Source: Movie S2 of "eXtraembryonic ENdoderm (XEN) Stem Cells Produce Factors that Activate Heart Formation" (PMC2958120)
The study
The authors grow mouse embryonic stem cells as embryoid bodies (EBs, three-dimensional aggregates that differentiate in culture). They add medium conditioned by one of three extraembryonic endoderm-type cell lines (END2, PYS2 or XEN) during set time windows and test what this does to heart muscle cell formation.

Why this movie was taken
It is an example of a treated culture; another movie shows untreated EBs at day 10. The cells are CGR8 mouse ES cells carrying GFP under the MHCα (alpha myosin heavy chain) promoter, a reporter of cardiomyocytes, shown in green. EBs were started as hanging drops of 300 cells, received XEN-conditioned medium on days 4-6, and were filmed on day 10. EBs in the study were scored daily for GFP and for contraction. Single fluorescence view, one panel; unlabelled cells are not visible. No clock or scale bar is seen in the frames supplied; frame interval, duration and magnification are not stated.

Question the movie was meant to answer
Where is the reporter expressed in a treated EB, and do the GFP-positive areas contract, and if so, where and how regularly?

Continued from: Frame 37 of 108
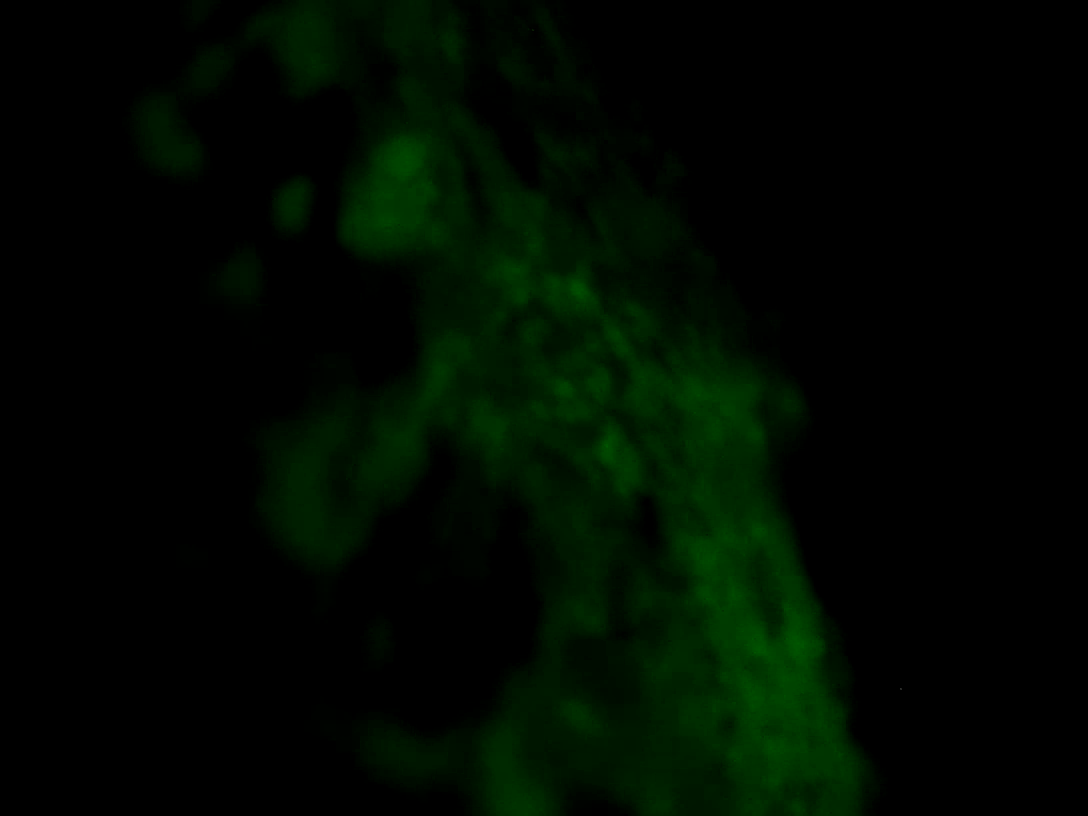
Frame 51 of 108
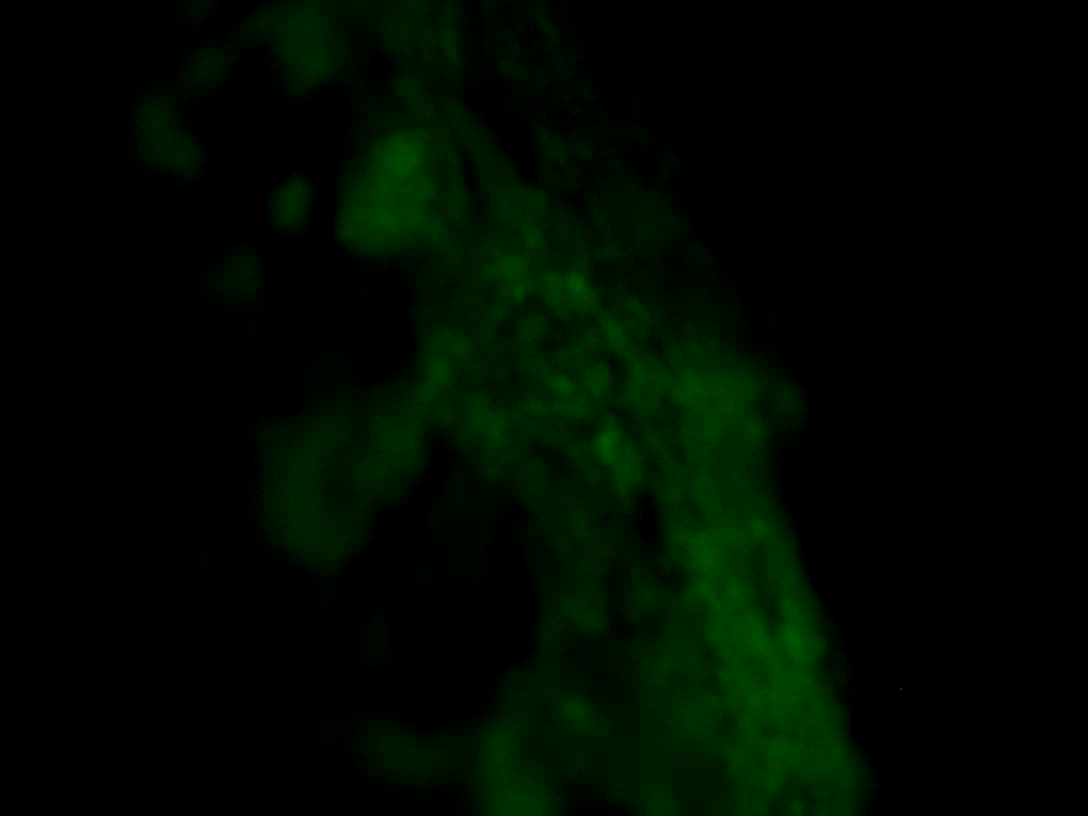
The cardiomyocyte tissue finishes relaxing and settles into a second diastole. Mesh cells creep a little further up the tract toward the large bright cluster, which itself edges slightly outward, mostly early in the interval; after that the mesh, flank slit and ring-like lobe hold their spacing through frame 51. This last creep is probably slow viscoelastic recovery of cells and matrix once most cross-bridges have detached, while pacemaker-like cells drift back toward threshold unseen by this reporter.

No extra beat interrupts the rest, even though the previous full contraction and return would have been obvious within it. About 19 frames have now passed since the second onset, still short of the first cycle of about 25. The silence therefore argues against an early, irregular discharge but does not yet establish regularity: the test remains whether a third beat starts near frame 57. The small separate clusters also stay quiet, still giving no sign of a rhythm of their own.

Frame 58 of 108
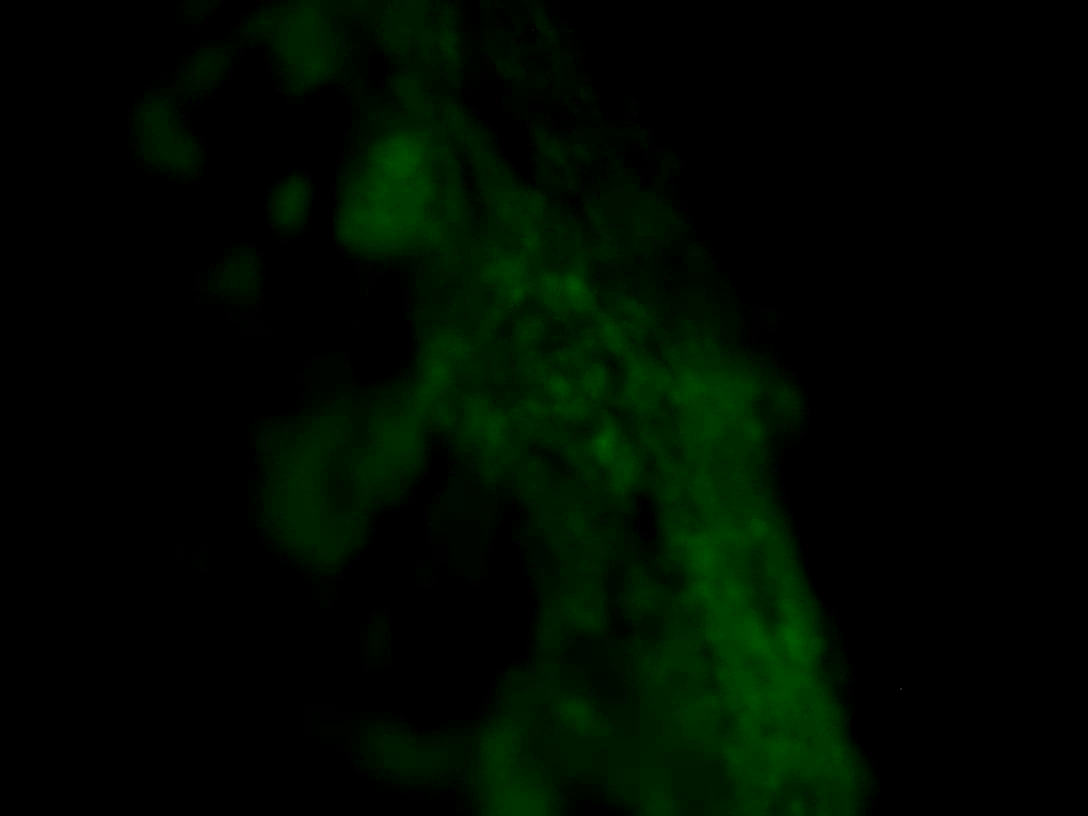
The cardiomyocyte tissue stays in diastole through frame 57, then probably begins a third contraction in the last frame step. Mesh cells lose definition together and shift only slightly, and the large bright cluster's lower border seems to edge toward the mesh. The flank slit and outer lobe barely move. This resembles the tentative start of the second beat, but there is no clear convergence yet, so a passing focus change remains possible until shortening grows.

If this is a beat, its onset falls almost where predicted, giving intervals of about 25 and 26 frames. Such similar intervals would suggest a stable pacemaker-like group reaching threshold at a steady rate, with excitation recruiting the same coupled tissue each time. Calcium release would just be starting to engage cross-bridges, before much force has taken up the tissue's slack. The small separate clusters have not visibly responded, as expected if they are towed only once shortening is larger.

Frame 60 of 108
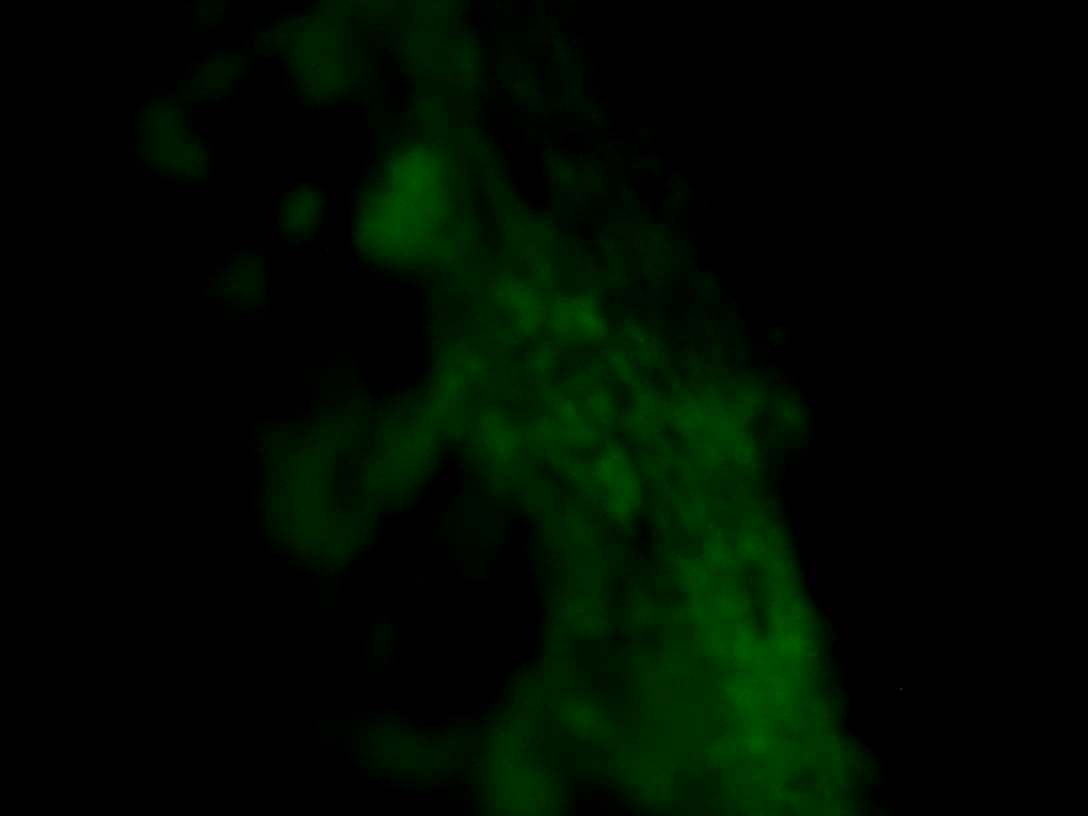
The cardiomyocyte tissue has fired its third contraction, so the tentative onset at frame 58 was a real beat. Mesh cells slide down the tract and the large bright cluster follows toward them, while the flank slit moves inward to meet them. Most travel comes in the first step; in the second the mesh still advances more slowly, but the slit starts to turn back, again suggesting that the lower flank yields first.

Contractions near frames 8, 34 and 60 give two intervals of about 26 frames, which now supports a regular rhythm, though still from few beats and with no absolute rate. A single dominant pacemaker-like group probably triggers calcium release through the same coupled network each time, which would explain the repeated movement pattern. The small separate clusters shift inward less, and the outer lobe stays nearly fixed while its arm is pulled, again fitting towing and anchorage.

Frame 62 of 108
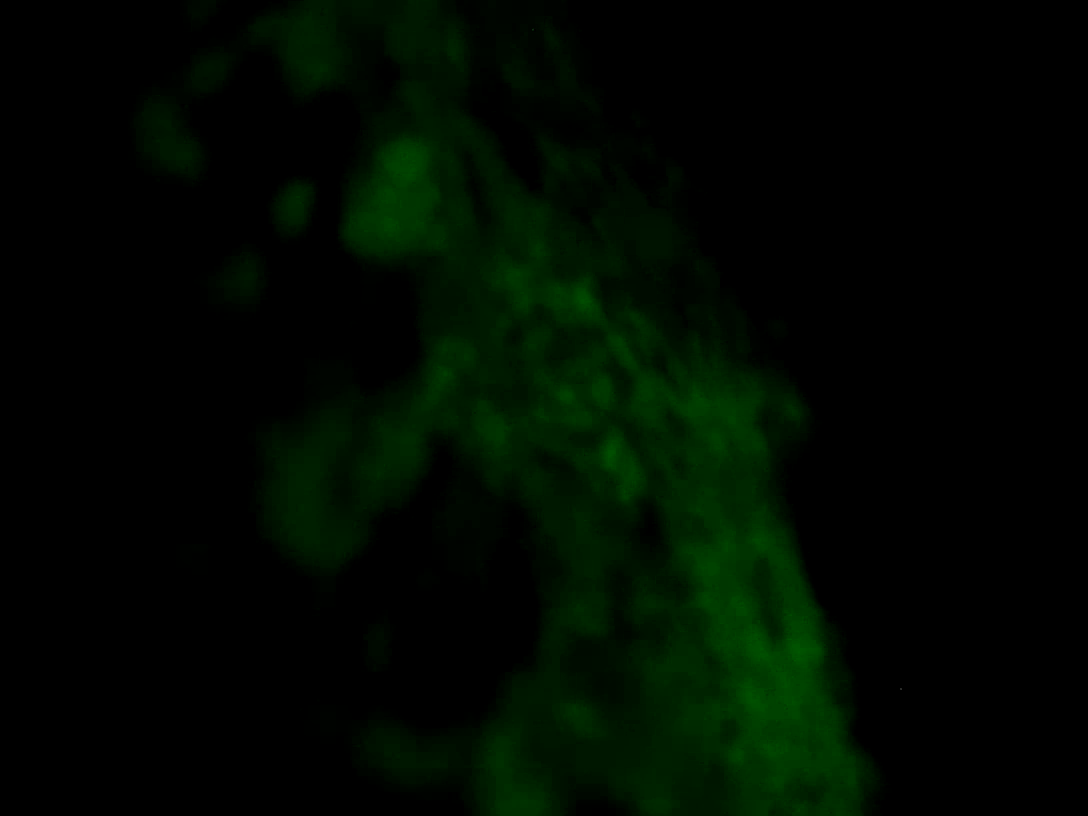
The cardiomyocyte tissue is relaxing from its third contraction, so peak shortening again came about two frames after onset. The large bright cluster moves away from the mesh, mesh cells slide back up the tract and the flank slit travels outward the opposite way, reversing the convergence just seen.

The parts do not let go together. The slit makes most of its outward travel in the first step, while the lower mesh holds its place along the tract and the upper flank still advances a little. The cluster recoils in both steps, further in the second, when the mesh covers most of its return. The slit had already turned before frame 60, so the flank leads and the mesh lags. Earlier or faster calcium clearance in the flank could explain this, but so could differences in stiffness or attachment, and the reporter cannot separate them.

The first beat's mesh also recoiled mainly in its second step, so relaxation, like onset, follows a repeatable pattern. The small separate clusters again drift outward less, and the outer lobe stays nearly fixed.

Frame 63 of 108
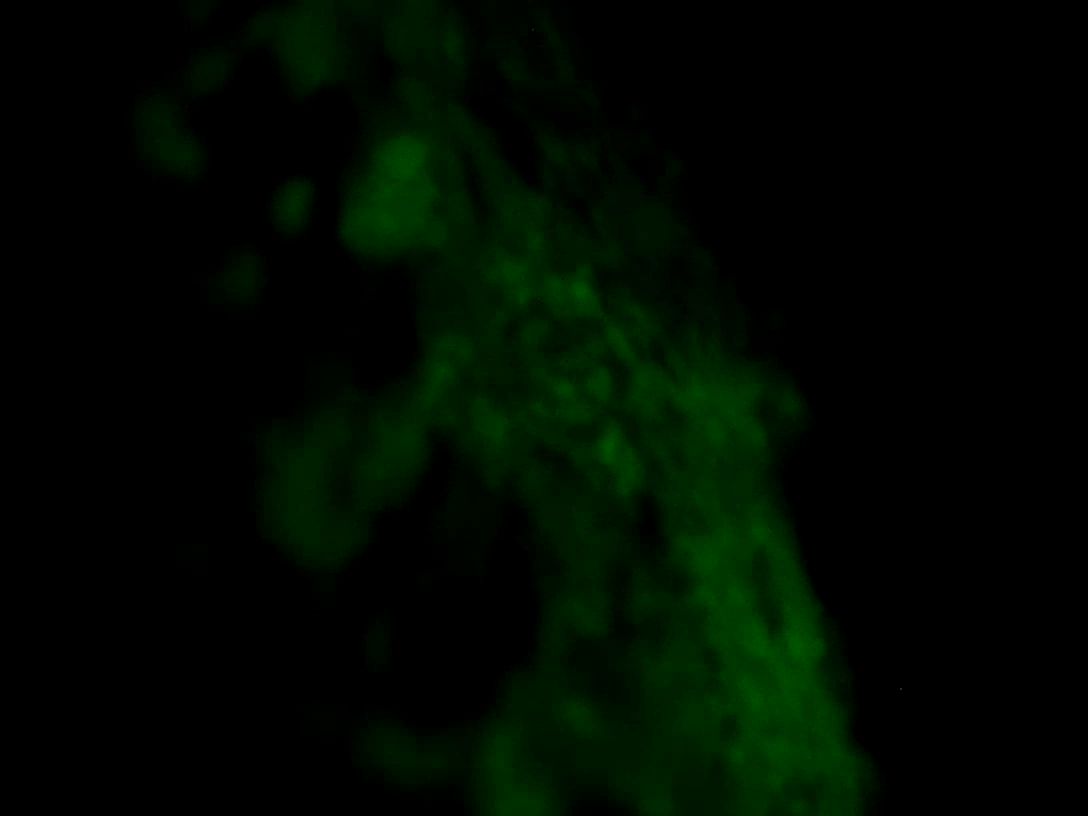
The cardiomyocyte tissue is still relaxing, but the stretch now lengthening has moved down the tract. Mesh cells slide further toward the large bright cluster, and the upper flank goes with them. The cluster itself edges outward less, so most of its recoil is already done. The flank slit, which had been travelling the opposite way, has turned and now follows the mesh, while tissue near the lower end barely shifts. Displacement therefore fades down the tract, so the region between the slit and the lower end is probably being drawn back to length.

The slit turned in the earlier relaxations too, which supports two phases: the flank yields first and is pulled outward, then the late-relaxing mesh stops pulling and the tissue returns together. Elastic recoil probably drives this second phase as the remaining cross-bridges detach, though staggered calcium clearance could contribute. The small separate clusters creep outward only slightly and the outer lobe stays fixed, again fitting towing and anchorage.

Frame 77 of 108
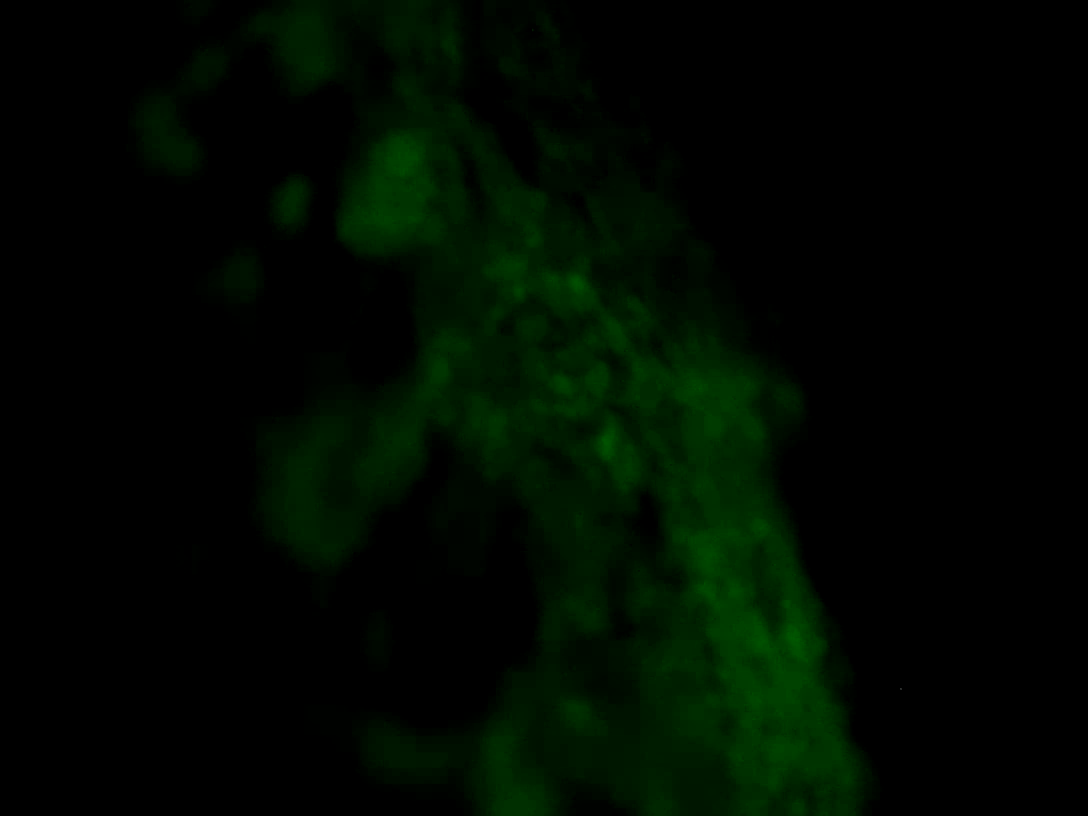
The cardiomyocyte tissue completes its third relaxation and returns to diastole. Mesh cells creep slightly further up the tract and the large bright cluster edges a little outward, almost all of it soon after frame 63. From then on, the mesh, flank slit and ring-like lobe hold their spacing through frame 77. As after the earlier beats, the last of this creep is probably passive viscoelastic recovery once most cross-bridges have detached, while calcium stays low and pacemaker-like cells drift toward threshold, neither of which MHCα-GFP reports.

No extra contraction interrupts the rest. About 19 frames have passed since the third onset, so the silence again argues against early or irregular discharge, and a steady rhythm predicts a fourth onset near frame 84. The small separate clusters also stay quiet while the tract rests, so three diastoles now pass without any sign of a rhythm of their own, which strengthens the case for towing.

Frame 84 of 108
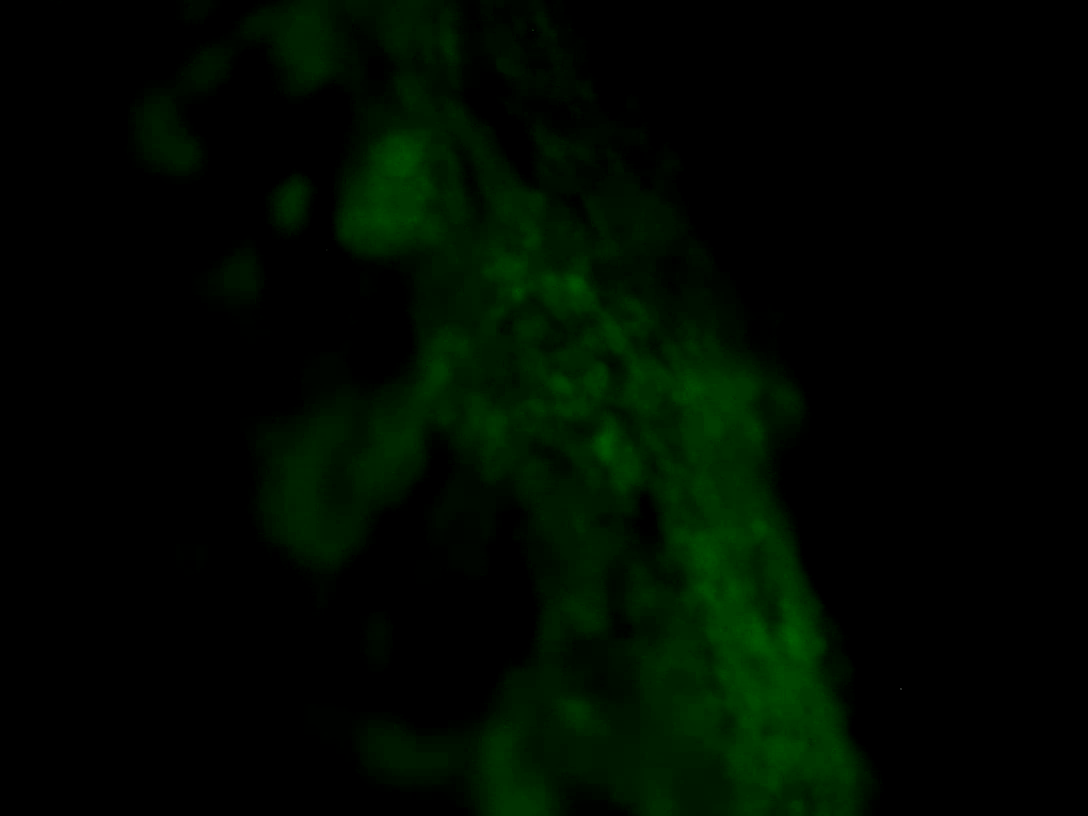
The cardiomyocyte tissue remains in diastole through frame 84. The mesh, flank slit, large bright cluster and ring-like lobe hold their spacing, and mesh cells stay about as well defined as before, without the blurring or convergence that marked the second and third onsets. Passive stiffness is probably still setting the tissue's length, with few cross-bridges attached.

The fourth beat was due about now, so its absence at frame 84 means the interval since the third onset is at least as long as the previous ones. That rules out an early contraction of the earlier size, but a delay of a frame or two would not contradict a regular rhythm. Small differences in how fast pacemaker-like cells depolarise could cause such a delay, as could frame sampling. A rest lasting much longer would instead suggest slowed pacemaking or an excitation that failed to spread. The small separate clusters are quiet too, again showing no independent rhythm.

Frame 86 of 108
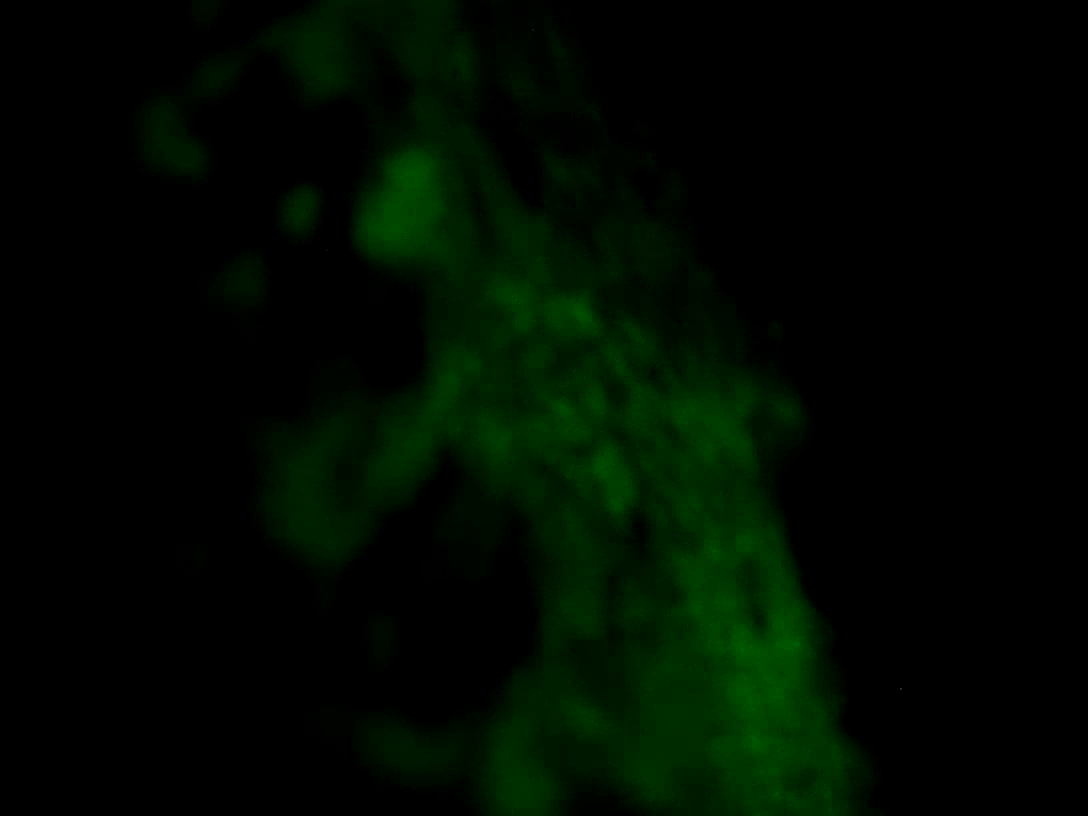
The cardiomyocyte tissue fires its fourth contraction, so frame 84 was the very end of diastole rather than a missed beat. In the first step, mesh cells lose definition and move only slightly, with the large bright cluster edging toward them, while the flank slit and lower flank already cover about half of their inward travel. In the second, the mesh slides down the tract by about a cell patch's width, the cluster follows less far, and the slit completes its inward shift. The flank therefore leads the mesh into this beat. It may be activated slightly earlier, or the mesh may need to take up more slack before it shifts.

Onset near frame 85 follows those near frames 7, 32 and 58. Matching the same stage of the upstroke in each beat gives intervals of about 25.7, 26.1 and 26.6 frames. These differ by less than one frame, so a steady pacemaker-like group is well supported, though real slight slowing cannot be excluded. The small separate clusters again shift inward less, and the outer lobe stays nearly fixed while its arm is pulled. A fourth repeat strengthens the reading of one coupled contractile region towing its neighbours.

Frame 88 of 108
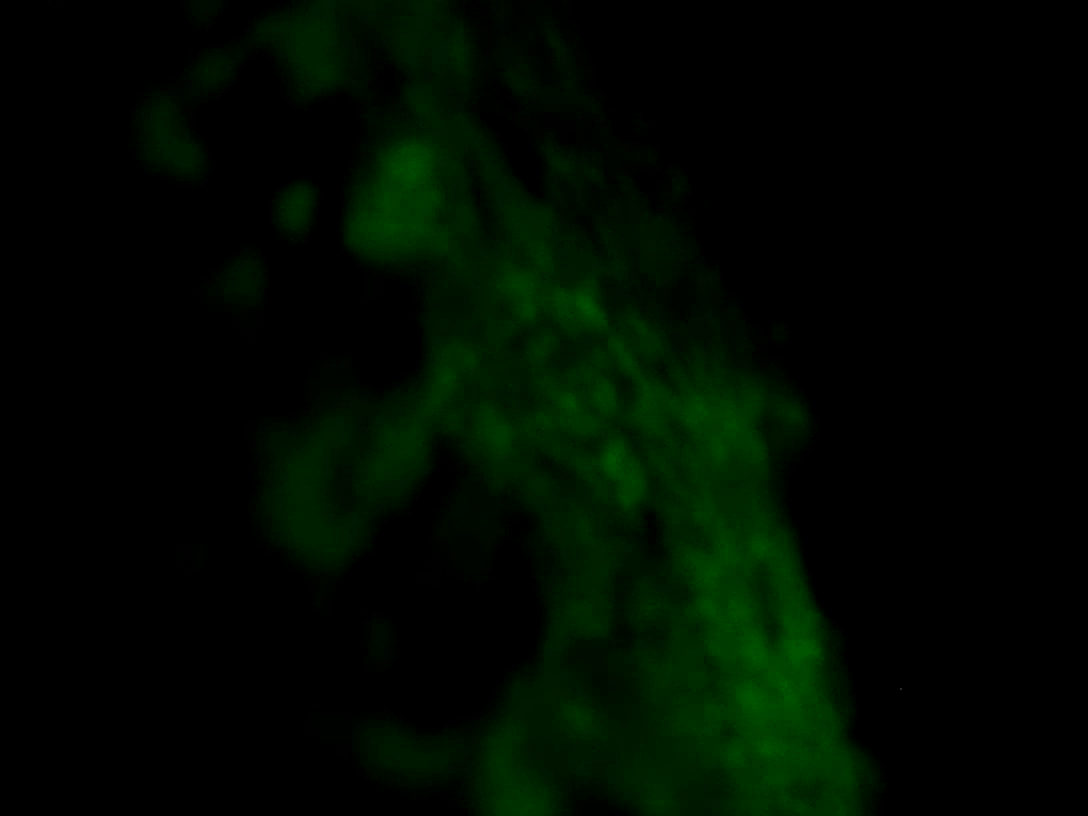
The cardiomyocyte tissue passes from its fourth contraction into relaxation, and again its parts let go one after another. In the first step the mesh still advances slightly down the tract while the large bright cluster holds still, but the flank slit is already travelling outward, away from the mesh. In the second step the mesh turns back up the tract, the cluster recoils and the slit continues outward. Mesh shortening therefore peaked near frame 87, about two frames after onset, as before.

The flank has now led the mesh in turning in several beats, so the stagger is probably built into the tissue. Earlier calcium clearance or cross-bridge detachment in the flank would let the still-contracting mesh stretch it, although stiffness or attachment differences could do the same. Peaks near frames 8, 34, 60 and 87 keep the cycle at 26–27 frames.

The small separate clusters drift outward only as the large cluster recoils, and the outer lobe stays nearly fixed, again fitting towing and anchorage.

